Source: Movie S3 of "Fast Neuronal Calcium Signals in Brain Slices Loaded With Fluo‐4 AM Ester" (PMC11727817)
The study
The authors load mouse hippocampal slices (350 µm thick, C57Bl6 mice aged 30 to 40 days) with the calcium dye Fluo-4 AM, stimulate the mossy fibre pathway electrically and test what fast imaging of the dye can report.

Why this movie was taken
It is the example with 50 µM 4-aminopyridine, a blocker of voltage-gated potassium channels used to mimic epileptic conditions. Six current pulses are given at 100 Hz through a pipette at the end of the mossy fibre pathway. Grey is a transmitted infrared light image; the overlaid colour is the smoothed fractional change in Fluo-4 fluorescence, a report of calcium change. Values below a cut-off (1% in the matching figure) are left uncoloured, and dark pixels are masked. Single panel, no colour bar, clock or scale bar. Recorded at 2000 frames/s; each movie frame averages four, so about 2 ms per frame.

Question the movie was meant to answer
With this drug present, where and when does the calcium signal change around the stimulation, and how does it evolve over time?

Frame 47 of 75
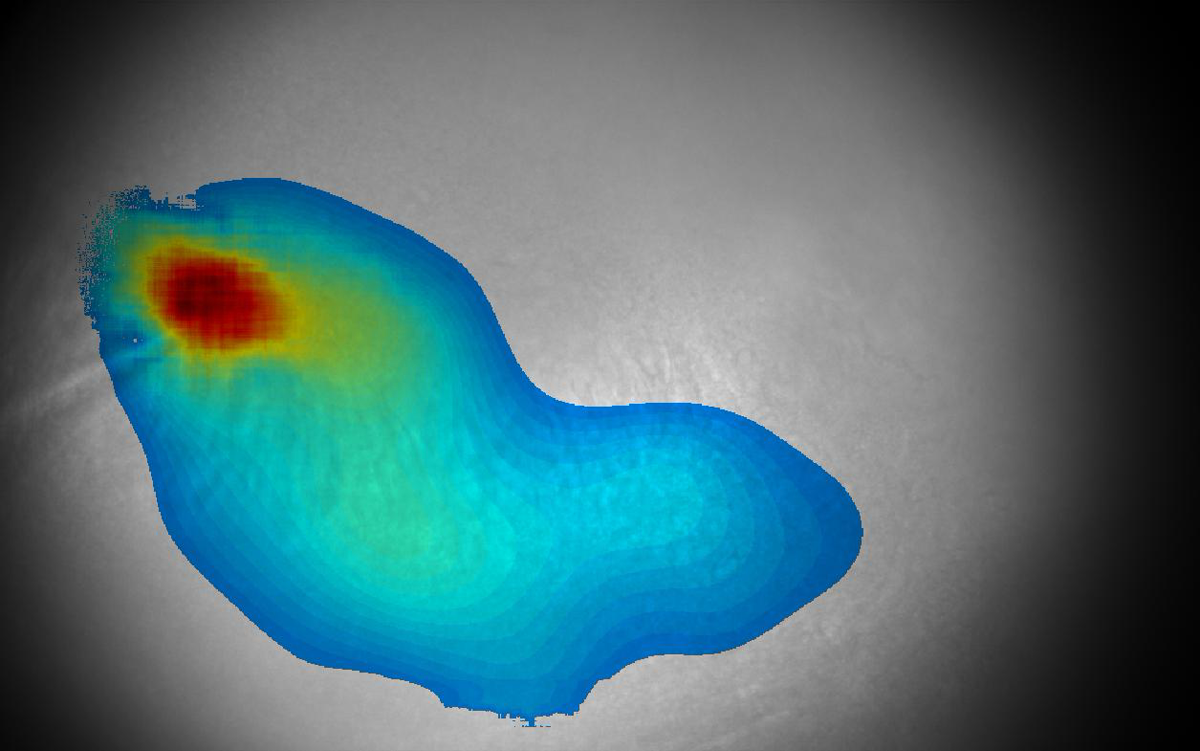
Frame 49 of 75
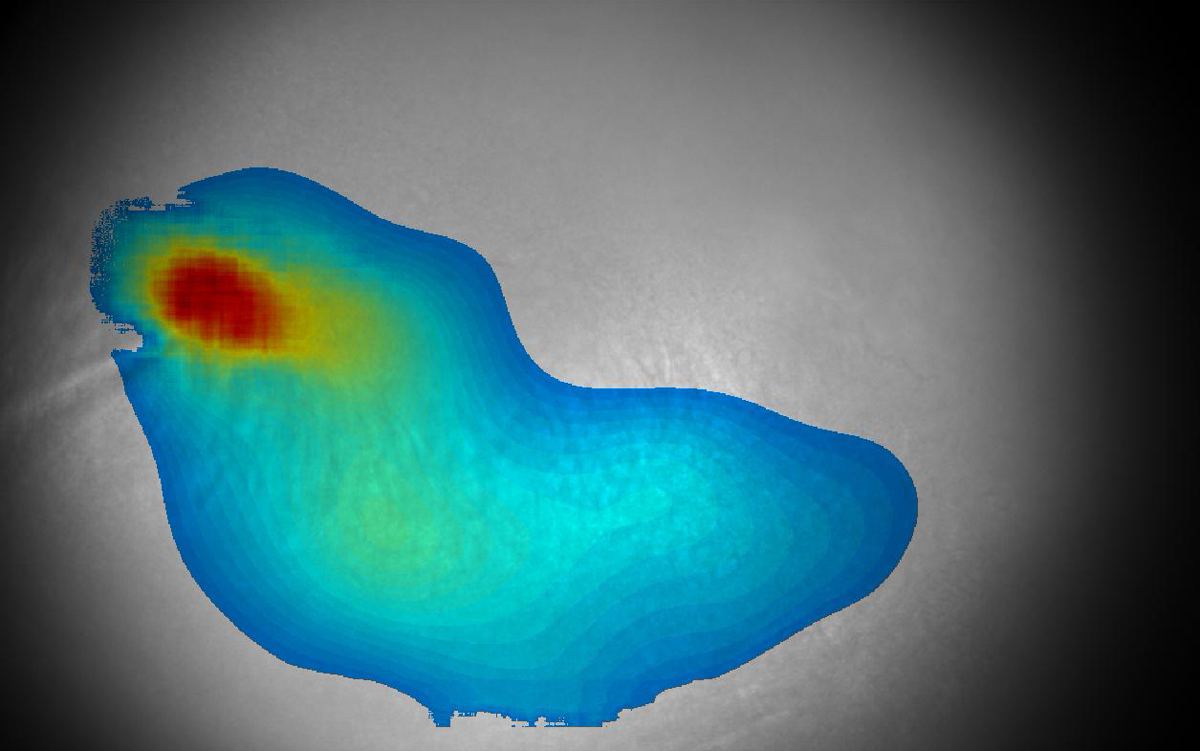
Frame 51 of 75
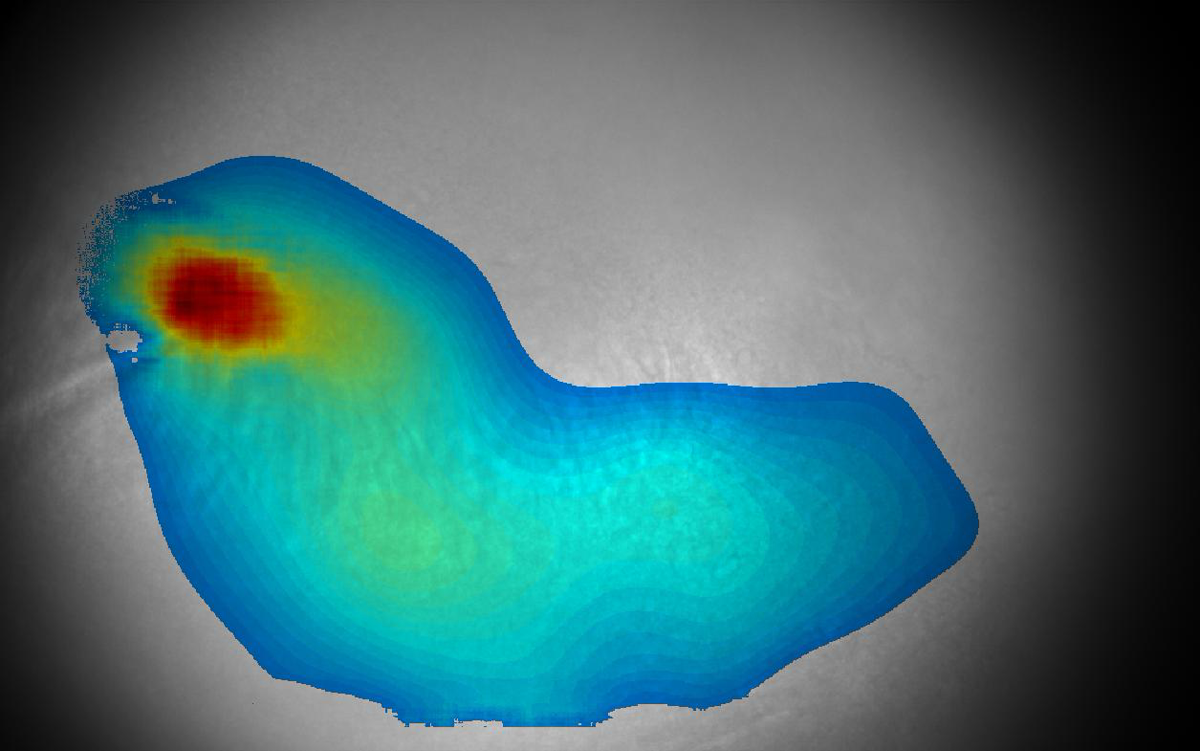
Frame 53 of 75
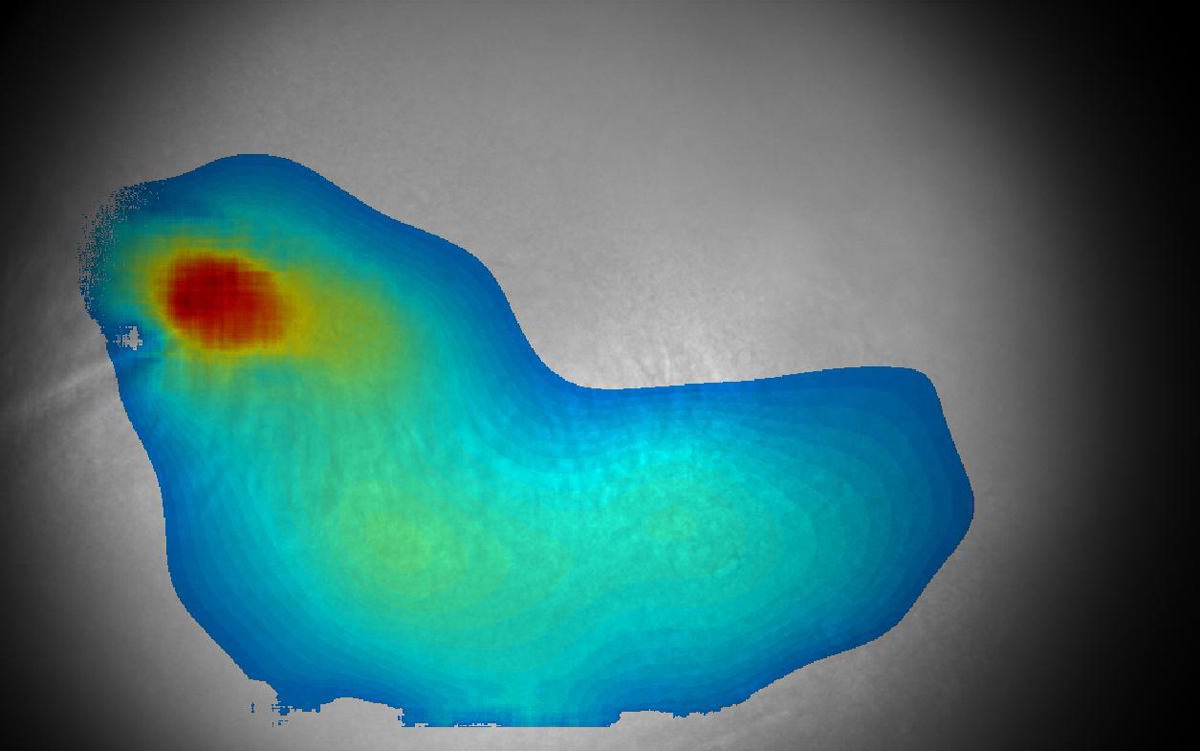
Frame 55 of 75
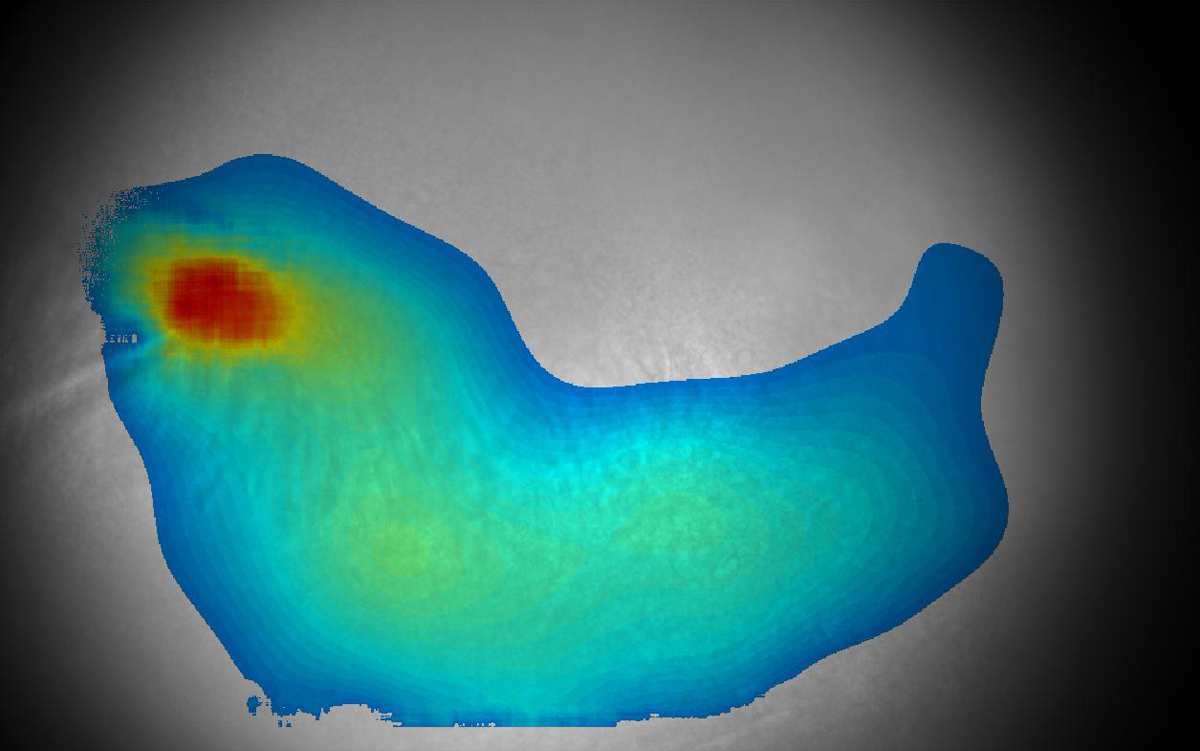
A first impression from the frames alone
The dendritic border of the pyramidal response stays fixed for about 50 ms while calcium behind it keeps rising. Seen: from about frame 49 the cut-off contour on the concave side of the band hardly moves, while Fluo-4 signal just inside it climbs strongly to the end. The tissue beyond stays uncoloured even when weak signal almost or fully encircles it (frames 70-75). Why it matters: with scattered light and heavy smoothing, a brightening source should push a fixed cut-off outward. A pinned edge suggests a real barrier, or a signal beyond it that is falling and offsets the spill-over. Guess: calcium entry is confined to somata, basal dendrites and proximal apical dendrites, with back-propagation or excitation held back in radiatum, perhaps by dendritic inhibition, since 4-aminopyridine also boosts GABA release in other preparations. A negative fractional change (bleaching, intrinsic optical change, filter undershoot) is the main alternative. The notes mention the uncoloured gap but not this immobility.

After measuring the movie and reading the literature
"Fixed" dendritic border is a slowly creeping threshold
In one drug-treated brain slice, the edge of the calcium signal that looks frozen creeps outward, because tissue beside it is weak and has nearly stopped rising; no barrier is needed to explain it, though none is ruled out.

The tests that would settle the mechanism cannot be run: raw profiles of this slice, block of inhibition in 4-AP, and voltage imaging are unavailable, and the movie never displays values below 1%. Everything below is from one 4-AP movie of one slice.

The first reader saw the calcium signal stop at a sharp line on the dendritic side of CA1 while tissue behind it kept brightening, and suspected a barrier or a falling signal beyond. Decoding the colours shows the line creeps: 18 pixels outward between frames 49 and 75, and outward in all 13 columns measured, from 5 pixels at the corner to 46 further along CA1. Only the corner is close to immobile. The encircled gap is there.

Tissue close behind the line does not climb strongly. Over frames 53-75 it gains about 15%, against 39-48% at 200 pixels or more; late growth lies toward oriens and distal CA1. The edge shift is closer to a prediction from the local rise than from the deep band in 64 of 65 column-windows. That is nearly an identity, but it removes the reason to expect a large shift.

Several measurements go against a simple reading. The local prediction overshoots in 4 of 5 windows, and proportional gaps overshoot in all 18 model runs; a flat gap fits best. Shallow and deep signals are not proportional. So radiatum seems to have plateaued, not to be rising with the band. A clear fall predicts no outward motion (18 of 18 runs), but a slight fall, 0.6 to 0.5%, gives 4-11 pixels and cannot be excluded. In the bicuculline movie the predictor fails column by column early and works late.

The paper supports a low, flat radiatum: in another 4-AP slice, unthresholded SR2 rises to about 1.1%, below SO2, and holds. Fig. 3b and the graphical abstract show this experiment, ending before the gap is encircled; the text does not discuss the edge. With bicuculline the border expands even while the band declines, compatible with inhibition, but slice, drug, field and cut-off differ. The control has no CA1 band.

Seen: a slow edge, and weaker, earlier-ending growth on the dendritic side. Untested: whether inhibition, staining, synaptic input or a travelling front causes it. The literature opened covers dendritic feedforward inhibition and layer-specific voltage maps, without this border. I judge the "pinned barrier" to be a display threshold over low, nearly plateaued radiatum.

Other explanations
(1) Falling or negative radiatum signal offsetting spill-over. Gaps falling by 0.2-0.8... specifically 0.6 to 0.3% or 0.8 to 0.6%, give -11 to 0 native px in all 18 runs, against about 12-13 seen. But a small fall, 0.6 to 0.5%, gives 4-11 px and is not excluded, and the nearly still corner at x=540-580 could hide one. SR2 does not fall in another slice. 0.12. (2) Dendritic inhibition holding radiatum at a low early plateau. Compatible with the flat gap and with border expansion in bicuculline, but drug, slice, field and cut-off differ, and no test in 4-AP exists. This would be a cause of the low plateau, so it overlaps the preferred account; as the main cause about 0.08. (3) Filter alone pins the edge: filtered, uniformly rising patterns still move 15 px or more. About 0.02. (4) Frozen or repeated overlay: excluded, all frames 48-75 differ. (5) Uneven resting fluorescence lowering radiatum fractional change: compatible, untestable here. (6) A travelling front from upper left to lower right making the concave side plateau first: the late-growth map fits this too.

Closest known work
Nearest, opened: PMC11727817 (source); same preparation, Fig. 3c shows a lower, non-falling radiatum signal under 4-AP. What is left as new is only the description of the contour in one movie. PMC11884961 (opened at passages): same group, Fluo-4 AM with bicuculline, signal beyond 500 µm; no 4-AP in passages read. PMC13167447 (opened at passages): same group, voltage and calcium, ROIs in radiatum. PMC3823620 (opened at passages): feedforward inhibition shapes voltage in CA1 dendritic compartments; single cells, no 4-AP in passages read. PMC6207578 (opened at passages): layer-specific voltage maps in CA1 during LTP. PMC6578979 (Barish 1996): not available. Six searches found no fixed calcium border under 4-AP.

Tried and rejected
Biharmonic fill of the gap gave minima of 0.92-0.95%, not validated; straight extrapolation of the edge slope would give about 0.5%, so no gap value is claimed. First forward model used one hand-made profile and suggested any fall would pin the edge; the wider scan showed a small fall is allowed, and I narrowed the claim. Times to 90% by depth were spoiled by decoding glitches at contour pixels and not used; early 5-15 px values in a check likewise. Flickering blob near the top margin not used.

